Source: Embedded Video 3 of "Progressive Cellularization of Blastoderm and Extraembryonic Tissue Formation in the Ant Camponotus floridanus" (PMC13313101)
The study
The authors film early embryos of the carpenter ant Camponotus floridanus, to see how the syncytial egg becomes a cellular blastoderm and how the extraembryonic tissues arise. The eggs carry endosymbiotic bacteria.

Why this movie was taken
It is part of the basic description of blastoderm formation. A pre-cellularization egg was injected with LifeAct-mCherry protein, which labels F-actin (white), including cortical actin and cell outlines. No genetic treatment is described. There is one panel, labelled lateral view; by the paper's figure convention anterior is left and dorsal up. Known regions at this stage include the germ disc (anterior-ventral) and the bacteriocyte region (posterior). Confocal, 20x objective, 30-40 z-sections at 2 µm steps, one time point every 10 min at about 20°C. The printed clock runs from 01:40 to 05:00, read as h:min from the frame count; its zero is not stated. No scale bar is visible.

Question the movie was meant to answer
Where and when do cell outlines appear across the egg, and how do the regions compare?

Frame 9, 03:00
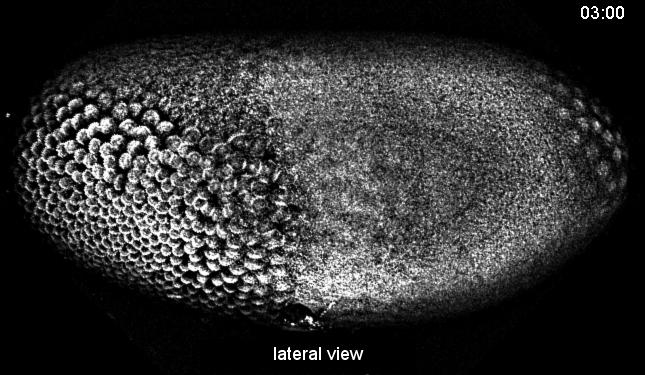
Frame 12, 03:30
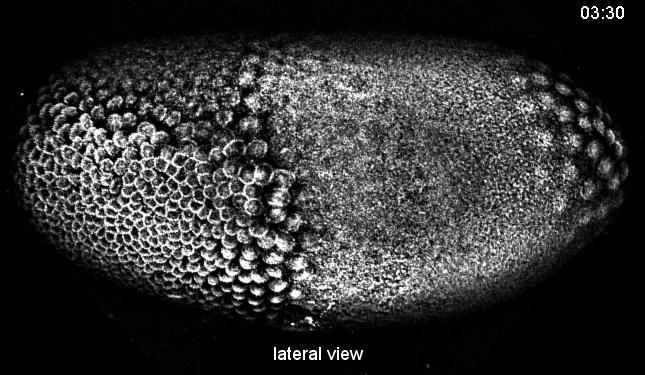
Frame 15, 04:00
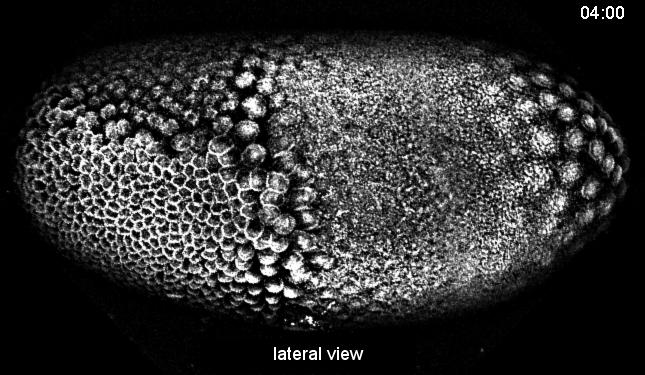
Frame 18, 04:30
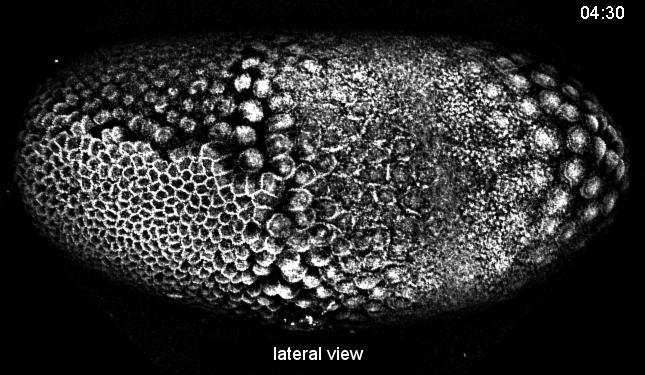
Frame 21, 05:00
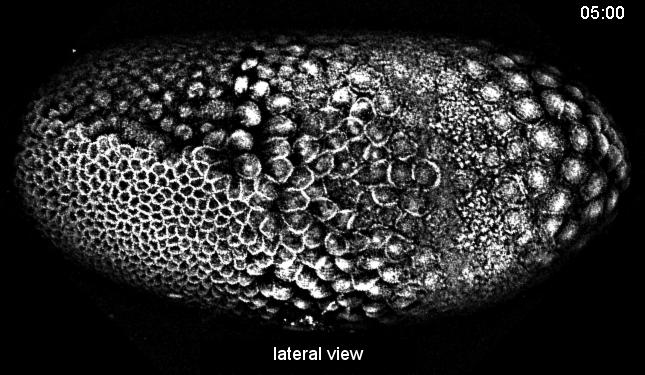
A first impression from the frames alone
Sharp edge between a tight polygonal lattice and separate small domes that do not join it. Seen: from about 03:30 the lattice ends dorsally along an increasingly clean line. Beyond it most domes stay small, rounded and separated by dark gaps up to 05:00, although cortex posterior to the disc is incorporated in the same period. Inference: neighbours at equal distance from the disc behave differently by axis, so contact or proximity is not enough. The line may be an early embryonic/extraembryonic boundary visible during cellularization, before any obvious tissue movement.

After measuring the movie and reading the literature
Germ-disc cells end sharply at dorsal amnion domes
In a carpenter ant egg turning into cells, the tight net of embryo-forming cells ends at a sharp upper edge; the bumps right at the edge mostly join the net, and the loose field beyond is the future amnion, as the authors label it in the same frames.

Two tests the claim needs could not be run: staining a filmed egg for an amnion marker, and labelling domes to follow fate. Two that could be run went partly against it. Of 16 domes or margin cells at the edge at 03:30, 9 end inside the net by 06:30, 2 flatten and fade outside it and 5 are ambiguous. And the cortex posterior to the disc, offered as the contrast, is itself unfinished at 05:00; it closes into polygons by 08:10.

What remains is real. The small germ-disc cells close into a net that ends dorsally along a line. The brightness step narrows from 18-24 px to 6-10 px, and scatter about a straight line falls from about 20 px at 03:10 to 5.5 at 05:00. A connectivity test separates the two sides: the net is one connected bright mesh enclosing dark islands, while the dorsal field is bright islands in connected dark at 11 of 11 time points to 17:20, with noise in between. Those late points come from Supporting File 3 panel b, the same recording. The net too weakens by 17:20.

A second embryo viewed from the dorsal side shows the domes separate face-on, so curvature does not make them, and a lateral section shows labelled amnion against the disc. That is 2 of 5 movies opened; the others view the wrong side or time, or are the same recording.

The line does not precede movement. By 05:00 domes have moved ventrally 20 px, the edge 14.5 px and the net 9 px, with bacteriocytes going the other way.

The boundary's identity is already published. Figure 2b' and c' colour frames 15 and 21 of this recording with germ disc blue and the domes cyan as amnion. The text describes a granular amnion with weak outlines that contacts the disc and slips beneath it, and Cfl-piwi marks the presumptive amnion before and at onset of cellularization. The zen test was tried without a usable result. Supporting Fig S1 was available only as a legend.

Seen: the edge, its sharpening, the persistent difference, partial uptake of edge domes. Inferred: that the actin line equals the piwi edge. Untested: what causes it. New beyond the paper are only margin details from one embryo: uptake of single domes, fading of two neighbours, and faster drift of domes. Dome counts (157-221 in a window) exceed the 8-10 stretched amnion cells the authors propose, so domes may not be cells. Ordinary result, low interest.

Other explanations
1. The dorsal domes are only late and will join. About 4% for the whole field. For: 9 of 16 edge domes join; posterior cortex at 05:00 is also unfinished. Against: field still island-like at 17:20, posterior cells closed by 08:10.
2. Limb or projection artefact. About 1% for the edge; dimming near the limb probably adds to the brightness ratio. Against: sharpening with a steady outline, domes separate face-on in another embryo, connectivity uses local contrast.
3. Mechanical seam without difference in identity. About 2%. For: domes converge on the edge faster than the net moves. Against: piwi difference near the onset of cellularization. Cause not tested.
4. Whole-egg roll explaining the drift. Unlikely: anterior and posterior move in opposite directions, and domes and net at similar x differ twofold.

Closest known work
Nearest: PMC13313101 (source, opened, full main text): same embryo, frames, boundary and identity. Left over: only the measurements at the margin (edge straightening, 9 of 16 edge domes joining, differential drift), in one embryo.
PMC12505272 (honeybee light sheet; opened, passages): Fig 2 legend outlines an embryonic/extraembryonic boundary with an actin label, but during gastrulation.
PMC11274815 (Tribolium Tc-zen1 series; opened, passages): sharp extraembryonic/germ-rudiment boundary by cell density and nuclear size at differentiated blastoderm; beetle, serosa rather than dorsal amnion.
PMC6047830 (Tribolium morphogenesis): search abstract only, not opened.
Chen et al. 2025 and Rajakumar et al. 2024 (ant developmental tables, cited by the source): not found by search, not read.

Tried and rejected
Rejected: limb artefact for the edge; rigid roll; the line preceding movement; the blanket statement that domes do not join; the axis contrast as something already shown by 05:00. Not usable: template match at the injection mark and caption, whose x shift slid along the bright feature. Dome counts are threshold-dependent local maxima. Not runnable here: co-staining a filmed egg, lineage labelling, nuclear label.

